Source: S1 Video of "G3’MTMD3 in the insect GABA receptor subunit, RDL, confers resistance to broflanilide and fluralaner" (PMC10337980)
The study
The authors ask whether one amino acid of RDL, the glycine at position 3' of the third transmembrane domain (G3'), matters for the action of the insecticides broflanilide and fluralaner. They test altered receptors in frog oocytes and use CRISPR/Cas9 to change this residue in Drosophila melanogaster.

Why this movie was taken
It belongs to a crawling assay comparing larvae homozygous for each substitution with the control strain. Four panels, labelled in the first frame: w1118 control (top left), G3' to methionine, G3'M (top right), G3' to glutamine, G3'Q (bottom left), G3' to serine, G3'S (bottom right). Each panel starts with four larvae (dark elongated bodies) on a 1.5% agar plate, seen through a stereomicroscope. No fluorescent marker is shown and no insecticide is mentioned for this assay. The assay recordings lasted 2 min; the caption gives filming at 3.33 fps, playback at 30 fps and 30-times speed, which do not fully agree, so time per frame is uncertain. No clock or scale bar is visible in the frames supplied.

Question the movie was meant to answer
How do larvae of the four genotypes move over the agar, and does their crawling differ?

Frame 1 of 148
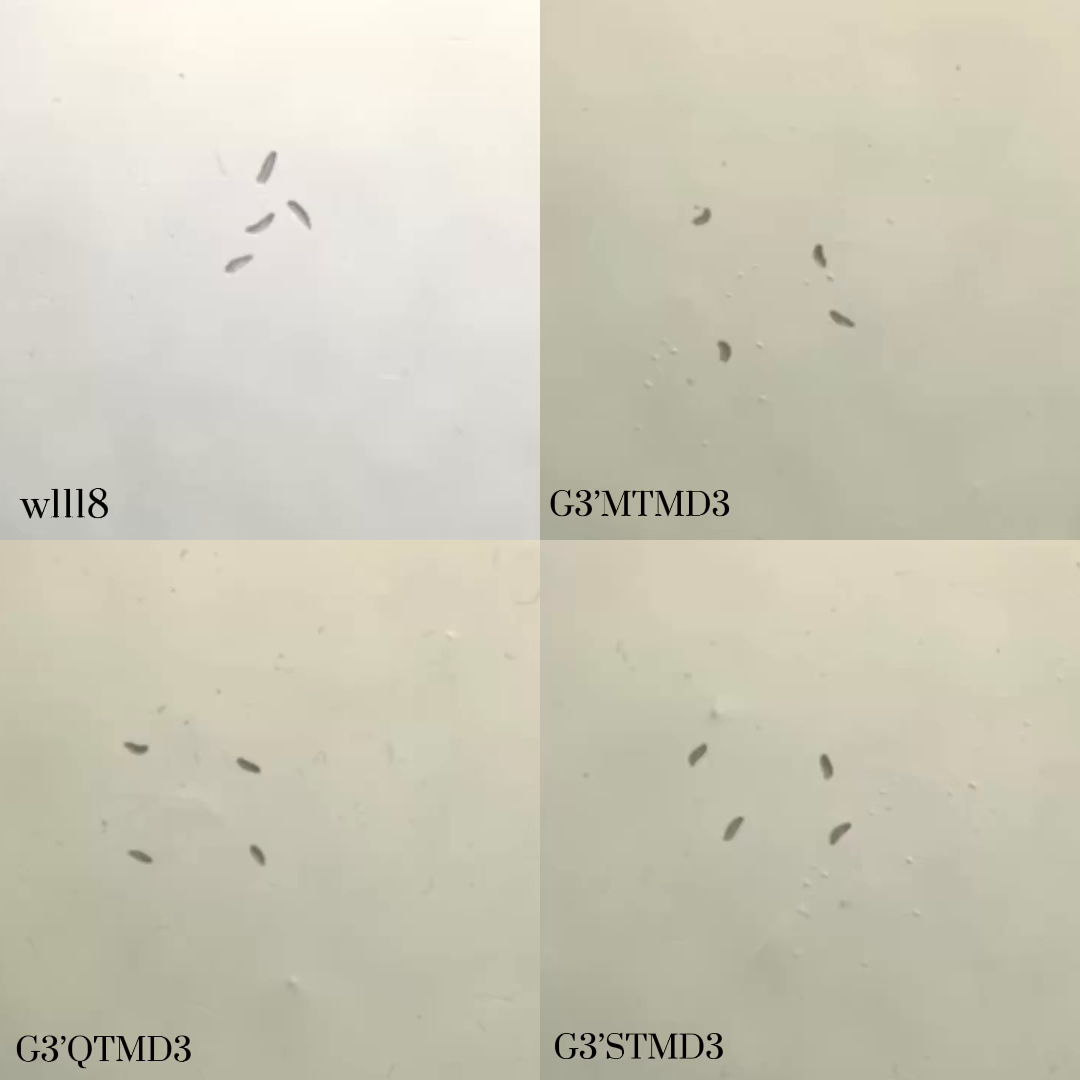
Each larva crawls by passing waves of body-wall muscle contraction along its segments, normally from tail to head, and it steers by pausing and bending its front end. From other work, circuits in the ventral nerve cord time these waves, and glutamatergic motor neurons drive the muscles. GABA acts mainly within the central nervous system, where RDL subunits form pentameric chloride channels. When GABA opens them, chloride entry usually holds neurons below firing threshold, helping to limit and time motor bursts. G3' lies in the third transmembrane helix, so replacing this small residue with a bulkier one could plausibly alter channel gating. With no insecticide mentioned, the assay asks whether each substitution itself carries a locomotor cost, since every RDL subunit in a homozygote bears the change.

All four genotypes begin with four larvae on the agar, the controls most tightly grouped. The control larvae look extended and gently curved, whereas larvae of all three mutants are only about three-quarters as long, and one G3'M larva is sharply bent. That bend could be an ordinary turn, a contraction phase or disturbed muscle coordination; without a scale bar, shorter bodies could also reflect magnification or age. A single frame shows posture, not movement, so these positions serve as the baseline for dispersal.

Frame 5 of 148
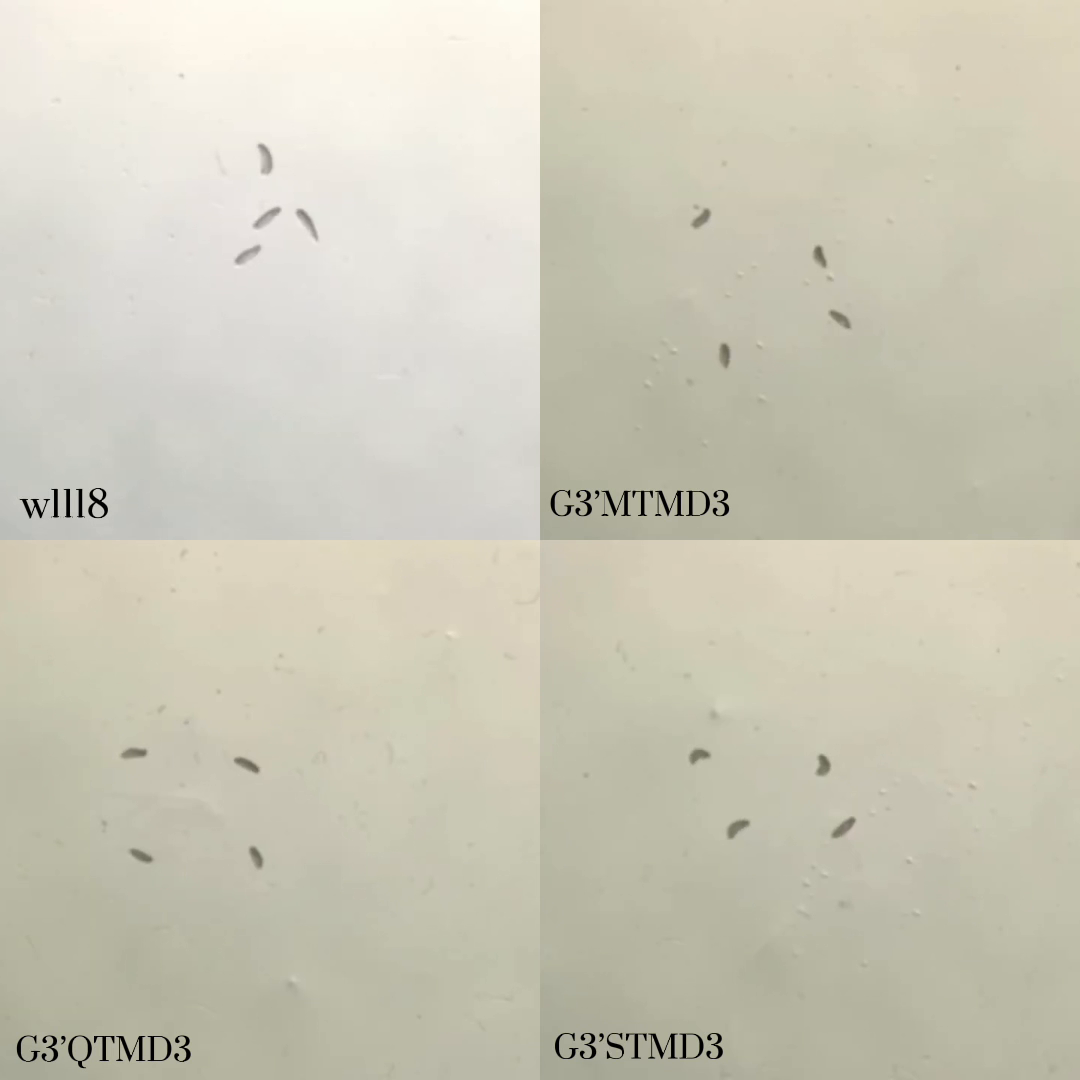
The control larvae are already turning muscle contraction into forward travel: three of them advance along their own long axes by roughly a third of a body length, staying fairly straight, as expected if waves pass down both sides in step. The fourth bends its body and reorients while also shifting a little, which fits steering.

The mutants mostly change posture instead. Three G3'S larvae curl, which requires stronger contraction on one side of the body wall, while the fourth straightens and edges forward. One G3'Q larva swings to a new angle, and the other Q larvae barely move. The sharply bent G3'M larva partly unbends and another straightens, so those bends are reversible, which argues against fixed contracture.

Muscles therefore work in all four genotypes, but the controls make more headway. Altered RDL inhibition could disturb the timing of waves or the balance between runs and turns, though ordinary pauses could look the same over so few frames.

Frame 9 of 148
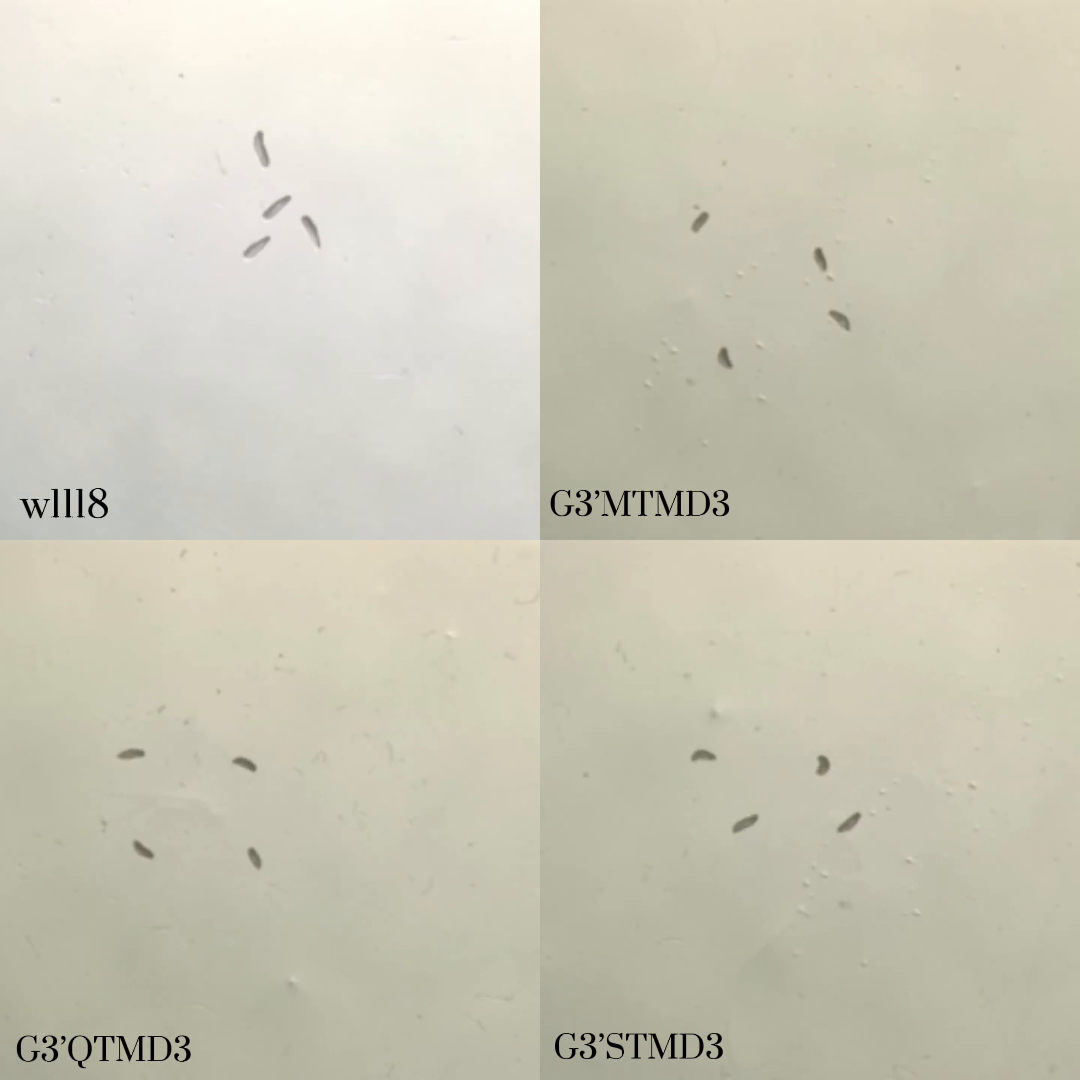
The control larvae keep crawling, and one completes a switch from steering to running: the curved larva straightens almost at once, then advances about a third of a body length along its new heading. Two of its neighbours gain a third to nearly half a length and the other less. Ending a turn requires the two sides of the body wall to contract evenly again, so that waves can push the animal straight ahead.

Two G3'S larvae make a similar, smaller gain, one of them after uncurling, so this substitution does not abolish the turn-to-run switch. A third stays tightly curled and the fourth stays arched, suggesting prolonged one-sided contraction or a long pause. The G3'M larvae hardly travel, although one finishes unbending and others bend slightly; the G3'Q larvae mainly reorient. Weak inhibition between motor bursts could prolong bends or prevent effective waves, but the movie cannot separate that from low drive to crawl.

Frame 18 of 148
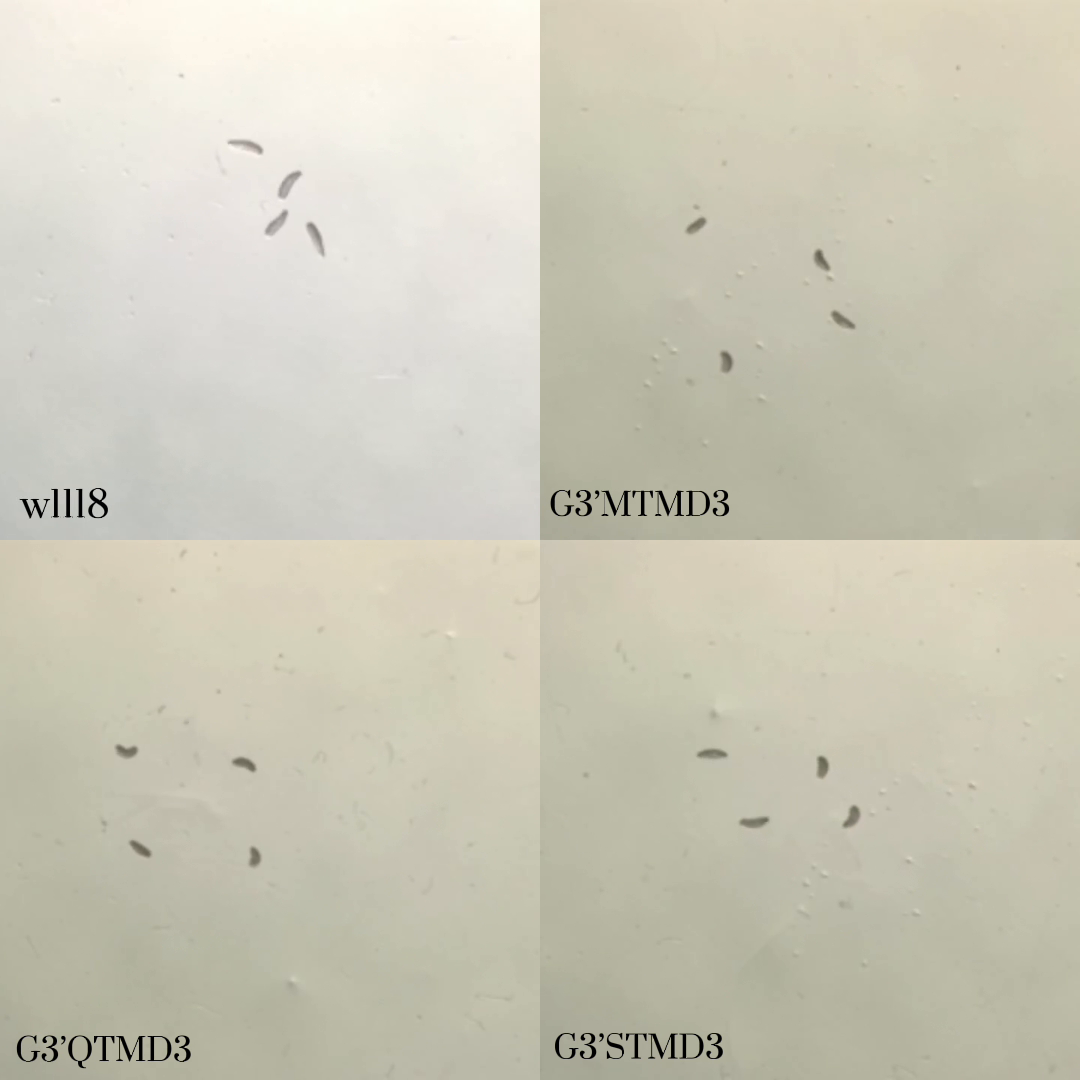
The control larvae now combine running with a complete turn. The leading larva bends its front end sharply to one side, and its rear follows until the body lies extended on a heading roughly 70 degrees away. Bending first and realigning behind is the normal steering order, probably because one-sided contraction of the front segments gives way to waves along the trunk. Two others travel about three-quarters to one body length, and the fourth about a third.

One G3'S larva follows the same sequence, arching and then straightening on a new heading, while the arched one uncurls and gains about a third of a body length. Its tightly curled neighbour loosens, so these bends are prolonged but not locked. Two G3'Q larvae instead curl nearly in place, and the G3'M larvae pivot, bend or straighten with little travel. Their muscles still contract, so a fault in converting bends into propagating waves is plausible, although infrequent crawling would look similar.

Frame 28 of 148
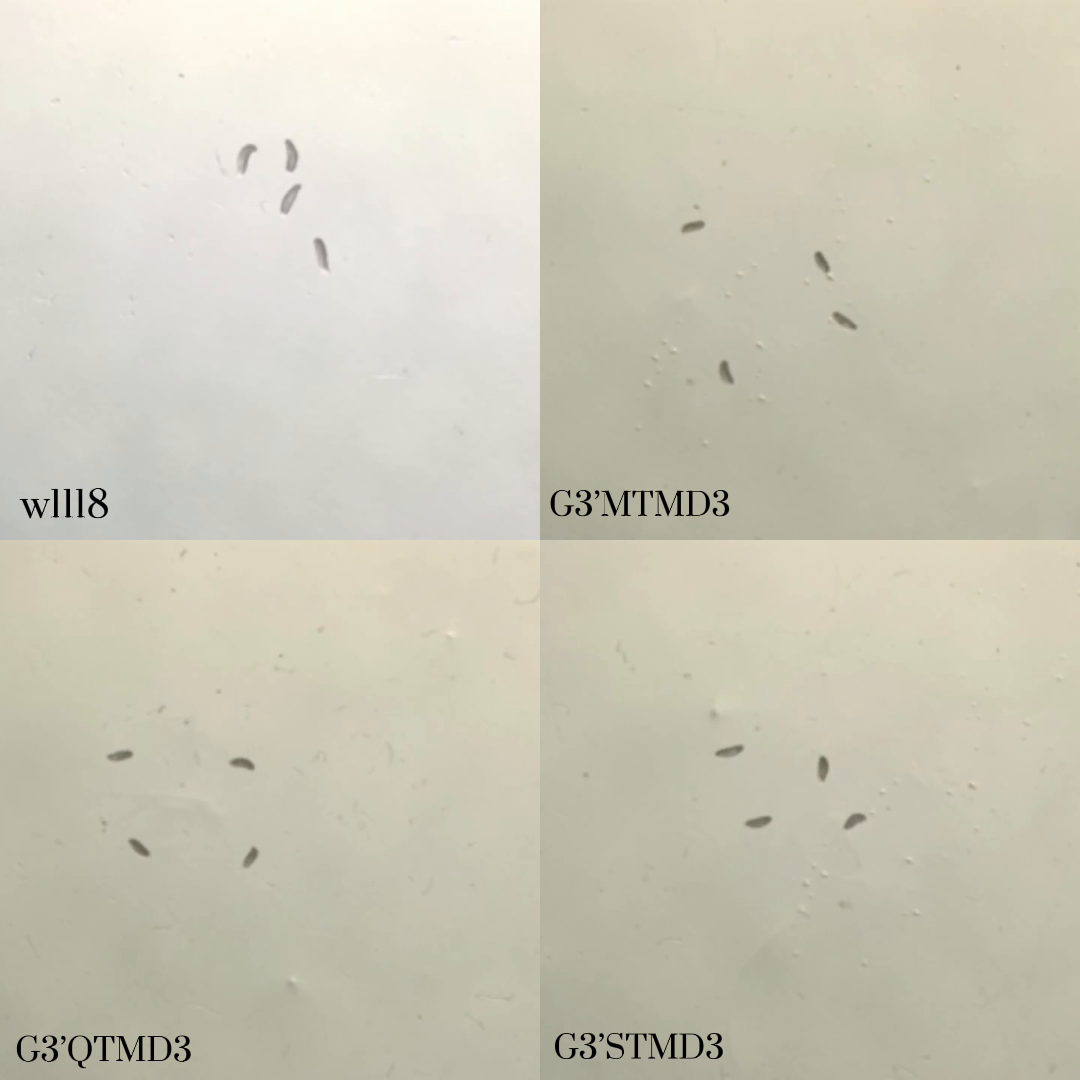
The control larvae keep linking runs and turns. Two fairly straight runners cover about three-quarters of a body length and a third about half. The fourth folds its front end into a tight hook and then draws its trunk around the bend, so it is now heading well away from its old course. One of the runners starts to bend its front end just as its run ends, so steering follows travel almost without a break.

The mutants' bends also resolve. Both curled G3'Q larvae straighten on new headings but gain almost no ground, so uncurling alone does not start a run. One G3'M larva unbends and moves about half a body length, the clearest travel in that genotype so far, which weakens the idea that G3'M cannot produce propulsive waves. One G3'S larva gains a little over half a body length while another swings to a new heading.

Altered RDL inhibition may therefore make runs rarer or shorter rather than block them, but smaller bodies or lower drive to crawl remain possible explanations.

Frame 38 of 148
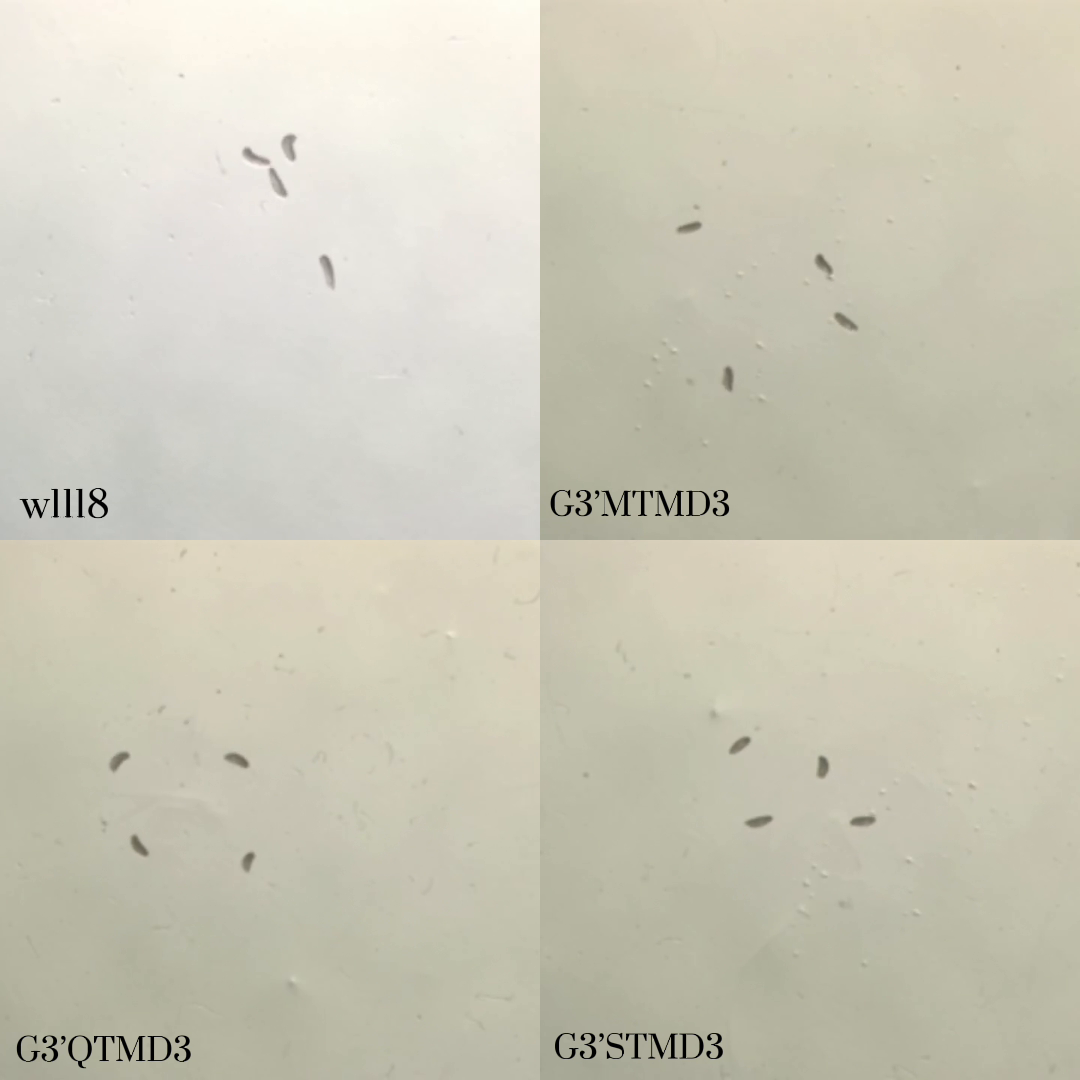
The control larvae spend this interval mainly steering, so even w1118 travel drops when one-sided bends replace symmetrical waves. One folds into a tight hook, straightens on a new heading and crawls on, completing the switch quickly. The hooked larva noted earlier had not finished its turn: it tightens into a C before opening out. A third casts its front end to one side, holds it for about three frames, then abruptly flips it to the other side. In other work, such head sweeps come from one-sided contraction of front segments while the larva picks a new heading (PMC3156121). The fourth keeps running about half a body length.

Two G3'S larvae also reorient or uncurl with modest gains, but the other two stay nearly in place. One G3'M larva bends, then straightens and edges forward about a quarter body length; the others barely travel. The G3'Q larvae mostly bend or pivot, one arching onto a new heading without a run.

Bending is therefore common to all four genotypes. The contrast may lie in how deeply larvae bend and how readily a run follows, perhaps because altered RDL inhibition changes left-right motor timing, though weaker drive or slower growth could contribute.

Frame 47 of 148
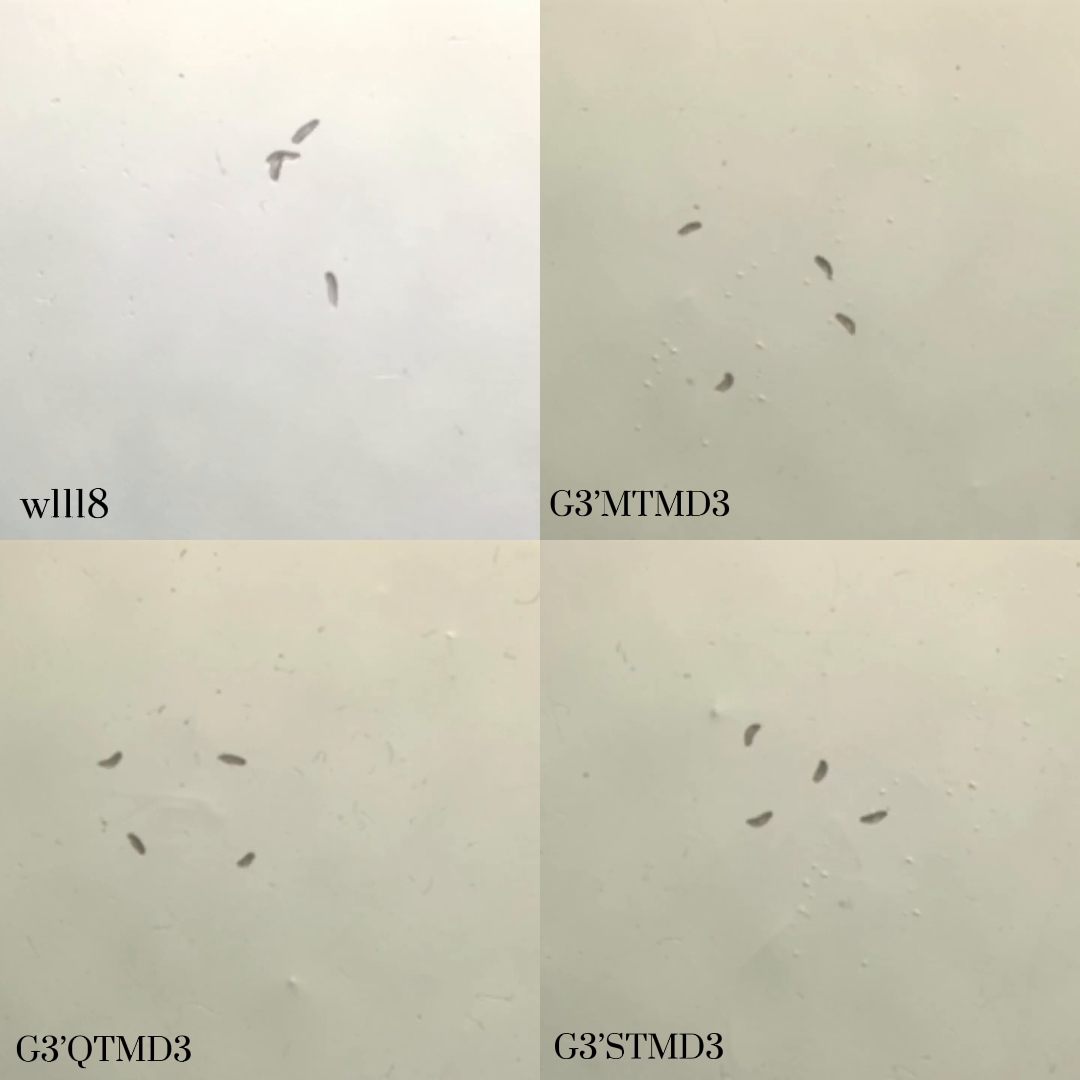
The control larvae return to running, and two meet without an obvious recoil. The larva that cast its front end to both sides settles on the second side, straightens there and gains about two-thirds of a body length, while the distant runner adds roughly half. One larva crawls across another's front end, forming a T, and its own front end gains most of a body length after first contact. In other work, touching a larva's front segments triggers withdrawal, hesitation, head swings and a new heading (PMC3514245); none of these is obvious yet, though overlap hides the finer response of the larva underneath.

One G3'S larva advances over half a body length while arching onto a new heading, and another gains about 40%, so this substitution still permits propulsion during or after steering. The G3'Q larvae mostly uncurl or rotate, with one shifting nearly a third of a length. The G3'M larvae bend almost in place: one curls while another bends and relaxes. This supports scarcer runs rather than paralysis, but cannot tell altered motor timing from low drive.

